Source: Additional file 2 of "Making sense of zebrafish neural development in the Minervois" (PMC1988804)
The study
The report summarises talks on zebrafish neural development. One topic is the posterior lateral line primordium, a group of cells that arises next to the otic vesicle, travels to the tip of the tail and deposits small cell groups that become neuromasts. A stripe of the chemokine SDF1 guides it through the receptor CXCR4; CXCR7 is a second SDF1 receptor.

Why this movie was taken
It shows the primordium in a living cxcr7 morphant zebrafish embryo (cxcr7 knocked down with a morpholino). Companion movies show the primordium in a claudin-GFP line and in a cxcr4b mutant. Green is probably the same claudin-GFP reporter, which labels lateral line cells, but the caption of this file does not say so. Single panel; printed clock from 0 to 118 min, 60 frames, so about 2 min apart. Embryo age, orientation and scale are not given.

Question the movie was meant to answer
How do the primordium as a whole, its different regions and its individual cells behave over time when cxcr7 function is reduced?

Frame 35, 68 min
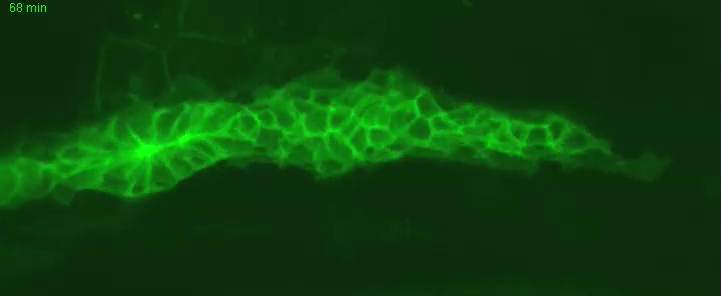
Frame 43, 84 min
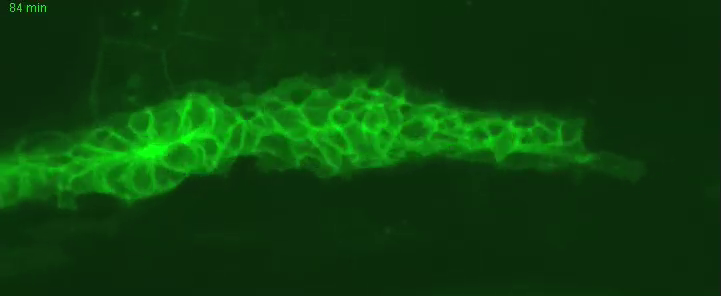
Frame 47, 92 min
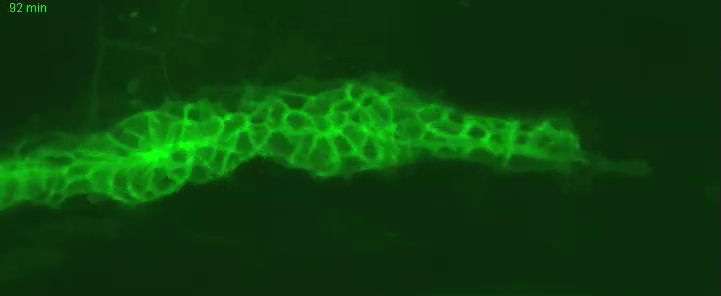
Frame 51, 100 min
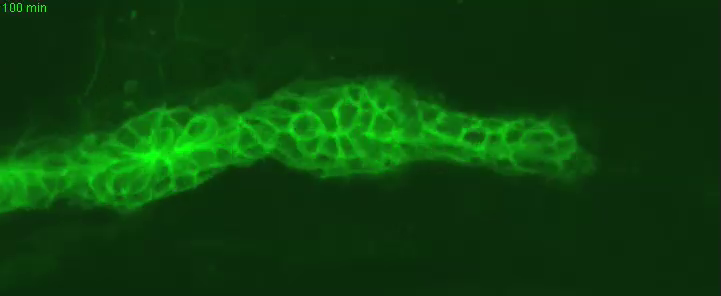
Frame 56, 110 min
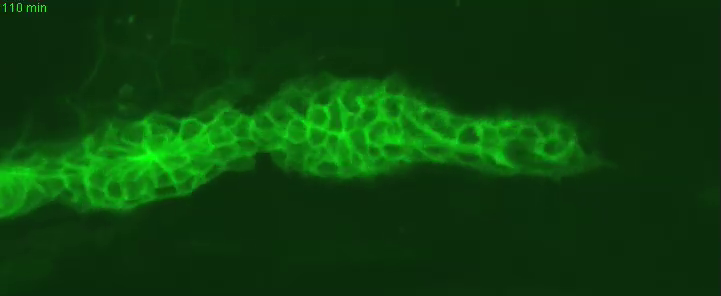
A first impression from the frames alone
The front domain itself splits into a rounded bulge and a narrow leading stalk, giving a three-part string of beads. Seen: at the start the front domain tapers smoothly to the tip. From about 68 min, and clearly by 90 to 94 min, a shoulder separates a rounded mid-body bulge from a narrow shaft only a few cells wide. By 110 to 118 min elongated cells cross this second neck, and the shaft ends in a small cluster containing large round cells. The notes follow only the waist between rear and front. Inference: the whole group may be subdividing by local contraction and stretching, with a neck forming at both ends of the stationary bulge. Opposed pulling by tip and rear could produce this, as could rosette contraction in the bulge.

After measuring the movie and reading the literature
Front of stalled cell group becomes a stalk
In one zebrafish embryo with reduced cxcr7, the front of the barely moving lateral line cell group changes over two hours from a gentle taper to a bulge with a narrow blunt stalk, lengthening first and shortening later, but it does not split.

The causes proposed for this shape cannot be tested here: there is one cxcr7 morphant, without volume data, force measurement or reliable cell counts.

The lateral line primordium normally crawls along the flank as a tapered group. In this embryo it hardly advances, and the first reader saw its front half split into a bulge and a stalk. The narrowing is real. Midway between bulge and tip, width falls from 0.70 to 0.53 of bulge width, at three of three thresholds. One wild-type primordium never falls below 0.67 in 124 frames. The cxcr4b mutant is curled and could not be measured. 'String of beads' is too strong: the stalk's end is only 7-9 px wider than its 50 px neck, a difference close to noise, and nothing separates.

The change also starts earlier than stated. The ratio is 0.69 at 36 min and 0.55 at 60 min, then nearly level. During that period the dim leading protrusion advances over the skin, and tissue between bulge and tip lengthens by 12% over 68 min. Afterwards the protrusion withdraws and the front shortens by 21%. Tip pulling therefore fits the period when the stalk forms. It does not fit the named frames, when bulge and tip approach each other. Nor are both ends of the bulge stretched together: the rear waist lengthens only later. Rosette contraction is poorly supported, because the radial focus seen in the bulge early is not visible while the stalk forms, though a numerical index barely detects that loss.

Two results go against a special mechanism. The moving wild-type front also lengthens and then shortens, 1.12 to 0.91 in 25-frame windows against 1.21 to 0.85 here, without a stalk. And skin sharpness falls, so tilt or a shifted focal plane remains possible, although stalk sharpness is stable.

I conclude that the front is drawn out and keeps a narrow shape after the tip retracts, at about 55%; the shape is seen, the pulling is inferred.

The source paper mentions only impaired migration, and Figure 4 shows no morphant. The nearest paper opened, PMC1847803, reports that cxcr7 morphant primordia fragment into 2-3 clusters in about 10% of cases. Stretching and compaction from unequal slowing are known (PMC12190344, PMC13405218), as are cycles of migration and stalling when cxcr7b expression is reduced (PMC11459259). What remains is the time course of one front domain. A key 2007 Cxcr7 paper was not opened, so I call this a new case of a known kind.

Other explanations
1. Opposed pulling by tip and rear, as the first reader proposed. For: thinning coincides with tip extension before 68 min, so tip pulling is plausible there. Against: in the named frames 35-60 bulge and tip approach by 21% while the stalk persists. The rear waist lengthens late (160 to 181 px) but shortens early (160 to 149 px), so simultaneous stretching at both ends of the bulge is not seen. About 15% as stated; its tip-pulling half is part of my explanation.
2. Rosette contraction in the bulge. For: the bulge widens slightly late, and faint converging outlines are visible at frame 58. Against: a clear radial focus at frames 4-8 is not seen at frames 18-50, when the stalk forms. The brightness index barely separates these states (six-frame medians 1.41 to 1.30, then 1.37), so this rests on the images. About 10%; an apex out of plane is not excluded.
3. Tilt or focus. For: skin loses sharpness, the bulge focus disappears, z handling unknown. Against: stalk sharpness stable, narrowing at 3 of 3 thresholds. Cannot be closed without volume data; about 20%.
4. Withdrawal of dim flat marginal cells, seen at frames 8-24. Narrowing also at the high threshold; contributor only.
5. Normal shape fluctuation. 124 wild-type frames, one embryo, never below 0.67; embryo-to-embryo variation untested. About 10%.
6. Early fragmentation as in about 10% of cxcr7 morphants. No separation here; not excluded and compatible with the main explanation.

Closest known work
NEAREST: PMC1847803 (opened). cxcr7 morphant primordia fragment into 2-3 clusters in about 10% of cases (Fig. 7C legend), occasional incompletely separated neuromasts at 48 hpf, stalled primordia usually round. Same knockdown and subdivision theme; fixed end points only. What is left as new is the time course of one front domain narrowing to a stalk.
PMC12190344 and published version PMC13405218 (both opened): slowing trailing cells stretches the primordium and splits rosettes; slowing leading cells compacts it and fuses them; also sometimes in controls. Covers stretch and compaction in general; different manipulations, no front stalk in the passages read.
PMC11459259 (opened): eya1 loss strongly reduces ackr3b (cxcr7b); primordia cycle between migration and stalling. Front shape not described in passages read.
PMC7688310 (opened): skin regrowth over a stationary primordium restores stretched leading cells before migration resumes. Different experiment.
Valentin, Haas and Gilmour 2007, cited in PMC12190344, was not opened and may already describe stretched cxcr7 morphant primordia.

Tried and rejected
My first reading, that the shoulder forms while the front shortens, was dropped: the ratio is already 0.55 at 60 min. My first reading that lengthening then shortening is peculiar to the morphant was also dropped, since wild type does it more weakly. Phase correlation for drift disagreed with the visible grid and was replaced by template tracking. A dense optical-flow run returned nothing and was replaced by patch matching, which as a check recovers visible waist stretching in wild type (two segments lengthen 1.7-fold). Over the whole film the shortening is only 12% between x=350 and 520. Rebound width and the focus index were judged too noisy to decide. Cells were not counted.

